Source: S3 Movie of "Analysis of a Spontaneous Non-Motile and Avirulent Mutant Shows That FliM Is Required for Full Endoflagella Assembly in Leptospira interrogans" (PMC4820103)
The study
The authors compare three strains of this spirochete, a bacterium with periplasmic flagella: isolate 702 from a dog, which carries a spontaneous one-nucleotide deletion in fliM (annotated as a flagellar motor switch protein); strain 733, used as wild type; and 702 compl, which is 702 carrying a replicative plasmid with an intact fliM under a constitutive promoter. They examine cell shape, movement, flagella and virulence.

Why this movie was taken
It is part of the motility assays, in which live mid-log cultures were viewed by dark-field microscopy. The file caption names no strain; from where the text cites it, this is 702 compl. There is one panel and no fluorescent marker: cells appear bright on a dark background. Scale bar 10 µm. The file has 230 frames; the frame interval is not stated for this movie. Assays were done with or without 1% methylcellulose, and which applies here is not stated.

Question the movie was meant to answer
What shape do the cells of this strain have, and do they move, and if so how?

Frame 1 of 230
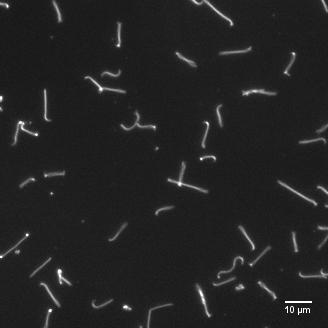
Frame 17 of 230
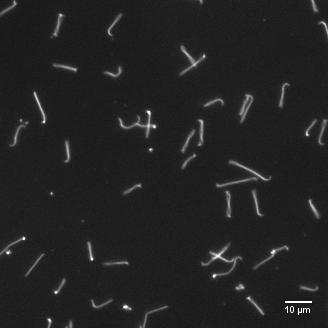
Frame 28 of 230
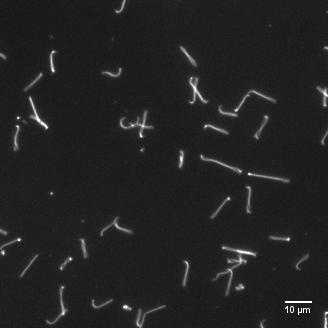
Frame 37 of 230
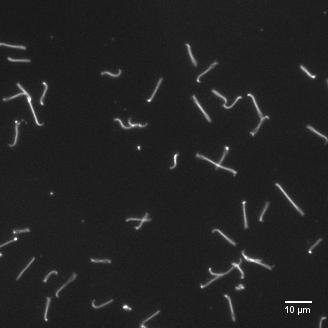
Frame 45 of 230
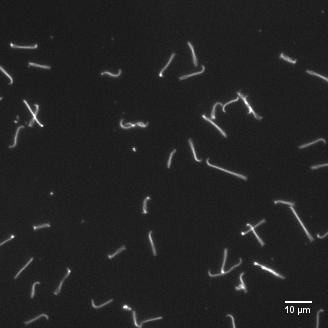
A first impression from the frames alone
A minority of straight cells is carried by the drift, so loss of the hook and loss of swimming go together. Seen: the lower-left straight cell shows no clear hook in any sampled frame and shifts leftward slowly until it reaches the edge (about frame 84). A second, longer cell, nearly upright beside the left edge in frame 1, also moves left at about that pace while slowly turning to a diagonal. It meets other cells but shows no run of its own, and its ends look mostly straight. The notes describe only the first cell. Hooked neighbours swim in all directions meanwhile. Known: in Leptospira, working periplasmic filaments bend the ends, and a replicative plasmid can be lost or unevenly expressed. Inference: these may be cells that lost or underexpress fliM and resemble the mutant. Dead cells, or hooks seen edge-on in cells with stopped motors, would fit too.

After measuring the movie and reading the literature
One rescued-strain cell stays straight and merely drifts
In one movie of a spirochete culture whose swimming had been restored with a plasmid-borne gene, a single fully visible cell never showed bent ends and only drifted, but a second drifting cell did have a bend at one end, so being unbent and not swimming did not go together in general.

The test the claim needs came out against it. If losing the hook and losing swimming go together in this culture, unhooked cells should be enriched among passive ones. They were 1 of 15 slow tracks and 2 of 87 fast tracks (p=0.38), with the same median hook fraction. Nor does this movie exceed the wild-type-like one: 1 of 102 against 0 of 154 tracks (p=0.40). The second needed test, FliM, plasmid or viability per cell, cannot be run from the files.

What remains is one well-seen cell. In Leptospira, coiled periplasmic flagella bend the ends into hooks and spirals, and their rotation drives swimming; the fliM mutant lacks both. Cell A, about 10.8 um long, drifts left for some 87 frames with no hook in any of 62 clean frames. It has the longest unhooked run of its movie at every threshold tried, although at loose thresholds some wild-type-like tracks come closer. The same measure picks out mutant cells in S1 (3 of 12 tracks). A moves at about the pace of other passive objects, with angular jitter in the mutant range, and fixed dots exclude stage drift.

The second named cell fails. Cell B is passive, but its lower end carries a clear hook in 73% of clean frames; stills caught it end-on. It resembles the one-hooked, unpropelled minority that the authors report in the mutant. Glass-bound cells also keep their bends. So in this movie a cell can be passive with its hook.

Why A is straight is untested. Failed complementation in that cell is my leading reading at about 40%. The paper's plots show a small tail of short stained flagella in 702compl, about 10 of 210 against 2 of 210, and of long cells. Against it, the culture was under selection, bulk FliM is at least at wild-type level, the strain spreads in soft agar, and A has normal length. A dead cell that lost its curvature is nearly as likely, and a rare background also found in wild type is open.

The source text reports restored shape and motility without exceptions. Nearest known result is the paper itself; the addition is one straight drifting cell and one one-hooked drifting cell in the rescued culture. That is modest and expected of imperfect rescue or of a few dead cells. Several 702compl and wild-type movies with a viability stain and per-cell FliM would decide it.

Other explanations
(1) Dead or damaged cell that lost its curvature, about 35%: no viability stain, so not excluded. Against: intact even outline; glass-bound non-swimmers keep their bends.
(2) Ordinary background of rare straight passive cells that WT also has, about 20%. Against: 0 of 154 WT-like tracks; but this is not statistically different from 1 of 102. At a 2.5 px hook threshold one WT-like track also counts as unhooked and runs reach 43 frames.
(3) Hooks seen edge-on, <5% for A: over 62 clean frames (80 by eye) none reappears, whereas B's hook disappears and returns within about 8 frames. For B this is why stills looked straight.
(4) Stage drift: excluded, stuck dots are fixed.

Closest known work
Nearest: PMC4820103 (source, opened). Same: straight, unhooked, non-swimming fliM mutant, a one-hooked passive minority in it, and plotted tails of long cells and short flagella in 702compl. Left as new: one time-resolved straight passive cell, and one one-hooked passive cell, inside the complemented culture.
PMC5953323 (fcpB, L. biflexa; opened at passages): loss of hooks, plasmid complementation restores shape; no residual straight fraction in the passages read.
PMC5892894 (fcpA, L. biflexa; opened at passages): cells without end curvature still swim slowly (0.8 um/s), so losing the hook need not abolish swimming; genomic complementation restores shape.
PMC4338851 (Leptospira shuttle vectors; opened at passages): vectors detected after hamster passage; other plasmids, no loss rate for pMaORI.
PMC3757020 (Borrelia hermsii fliH; abstract only): straight non-motile spontaneous mutant.
No openly searchable paper found on residual mutant-like cells in a complemented Leptospira culture.

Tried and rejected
Enrichment of unhooked among passive tracks, the test the claim needs, was run and came out null (1/15 v 2/87, p=0.38). Excess over WT-like tracks: null (p=0.40). Hook threshold varied 1.0-2.5 px: A stays longest in its movie, but separation from WT-like tracks falls (WT-like longest run 6, 6, 8, 33, 43 frames at 1.0, 1.25, 1.5, 2.0, 2.5 px, with an optically wider cell image in S2). The metric also scores bends in the mutant as hooks (median hook fraction of slow S1 tracks 0.38), so it is specific to very straight cells and misses part of the mutants.
Two low-hook main tracks are short fragments of fast swimmers, and a slow one at (188,55) shows bends by eye. Low-hook WT tracks shorter than 22 px are foreshortened or bent cells. Long cells at right and lower right, frames 110-230, do show hooks. B's hook flicker was not taken as motor rotation; passive rolling could do it. The free-dot track was captured by other cells and not used for long-range drift. My earlier wording that a few percent of cells might be unrescued was withdrawn: one cell gives no fraction.

